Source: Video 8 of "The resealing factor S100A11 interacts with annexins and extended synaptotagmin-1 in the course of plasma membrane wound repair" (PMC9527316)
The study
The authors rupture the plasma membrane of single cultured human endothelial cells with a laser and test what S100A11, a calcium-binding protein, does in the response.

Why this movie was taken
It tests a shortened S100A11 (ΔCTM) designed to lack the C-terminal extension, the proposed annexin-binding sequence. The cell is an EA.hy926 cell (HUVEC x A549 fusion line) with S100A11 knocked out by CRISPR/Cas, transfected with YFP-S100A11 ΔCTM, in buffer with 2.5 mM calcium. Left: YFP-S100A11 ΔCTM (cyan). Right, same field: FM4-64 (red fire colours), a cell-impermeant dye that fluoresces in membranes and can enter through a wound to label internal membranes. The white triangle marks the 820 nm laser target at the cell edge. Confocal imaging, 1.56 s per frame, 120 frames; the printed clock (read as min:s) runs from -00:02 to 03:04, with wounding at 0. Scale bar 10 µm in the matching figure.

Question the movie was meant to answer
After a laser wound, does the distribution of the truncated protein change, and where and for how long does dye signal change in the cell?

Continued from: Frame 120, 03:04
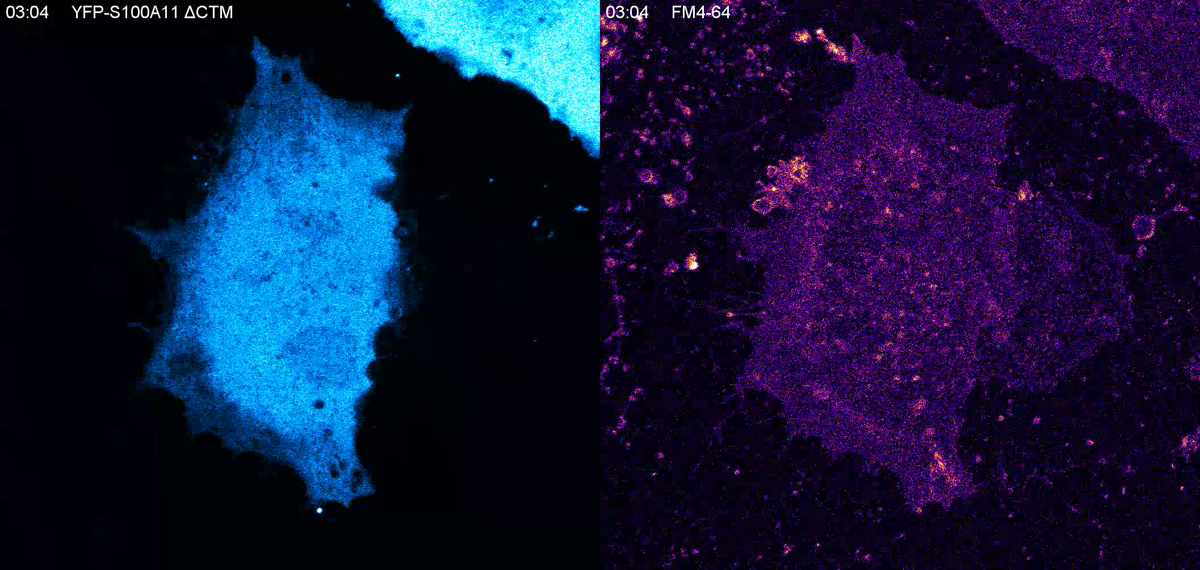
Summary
An endothelial cell survives a membrane rupture by closing the hole before too much calcium enters. In other work, the influx recruits annexins and drives exocytosis and actin remodelling; S100A11 may cross-link annexins. Here, before wounding, YFP-S100A11 ΔCTM is diffuse and FM4-64 labels the surface and probably endosomes. At 00:01 FM4-64 marks the rupture, while the truncated protein dims in the wounded lamella and brightens with fine spots about 12 µm inward. By 00:04 this zone moves toward the wound; YFP then gathers at the dye-rich margin, peaks at about 00:07–00:10, and is largely gone by 00:20–00:29. The outermost damaged lamella never regains YFP. FM4-64 at the wound stops rising by about 00:06–00:09 and stays in a ring-edged cluster, much of it outside the YFP-filled cytoplasm, until 03:04. The cell has probably resealed, or at least confined the damage: the cell body gains no lasting dye, and its overall YFP fluctuates in step with an unwounded cell. The cytoplasm behind the wound draws back slightly by 01:10. A lamella away from the wound spreads between about 00:29 and 01:55, retracts by 02:18, then holds.

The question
The movie answers this largely. The truncated protein's distribution does change: an inward zone at 00:01–00:03, then recruitment to the wound until about 00:20. It forms no lasting accumulation, but neither does full-length YFP-S100A11 in a companion recording, where wound signal fades by about 00:29. The proposed annexin-binding extension is therefore not needed for this brief recruitment. FM4-64 signal rises at the wounded margin from 00:01 and plateaus by 00:06–00:09; a faint rise out to about 14 µm subsides by 00:29–00:46. Net dye loading thus lasts only seconds, whereas companion cells lacking S100A11, or expressing the CM mutant, keep filling with dye for minutes. That fits restored repair, as other authors report for an annexin-interaction-defective S100A11 (PMC10988696). The plateau suggests closure, but retained dye cannot time it exactly, and one cell per condition cannot show small differences in speed.

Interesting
First, the early YFP zone and its spots form and reverse within seconds without the annexin-binding extension. Similar spots of full-length S100A11 partly coincide with E-Syt1 puncta in a companion recording, and the zone is absent with the CM mutant, probably disabled for calcium binding, so calcium-dependent binding at ER–plasma membrane contacts is likelier than displaced cytoplasm. Imaging ΔCTM together with E-Syt1 and a calcium indicator would test this.

Second, FM4-64-rich membrane remains outside the YFP-filled cytoplasm from 00:29 to 03:04. The cell may have partitioned off its damaged lamella without shedding it. The separation is clear; its cause is not. Electron microscopy, longer imaging and labelling of annexins and actin could show whether the cluster is sealed off.

Third, in the tail farthest from the wound, a YFP-lined loop present before wounding collapses by about 00:14, and round YFP-excluding spots, at least one of them present from the start, are more conspicuous by 01:10. This could be ruffling and macropinocytosis, possibly unrelated to wounding; confidence is low because focus may shift. Fluorescent dextran uptake in wounded and unwounded cells, with an inhibitor such as EIPA, would test it.

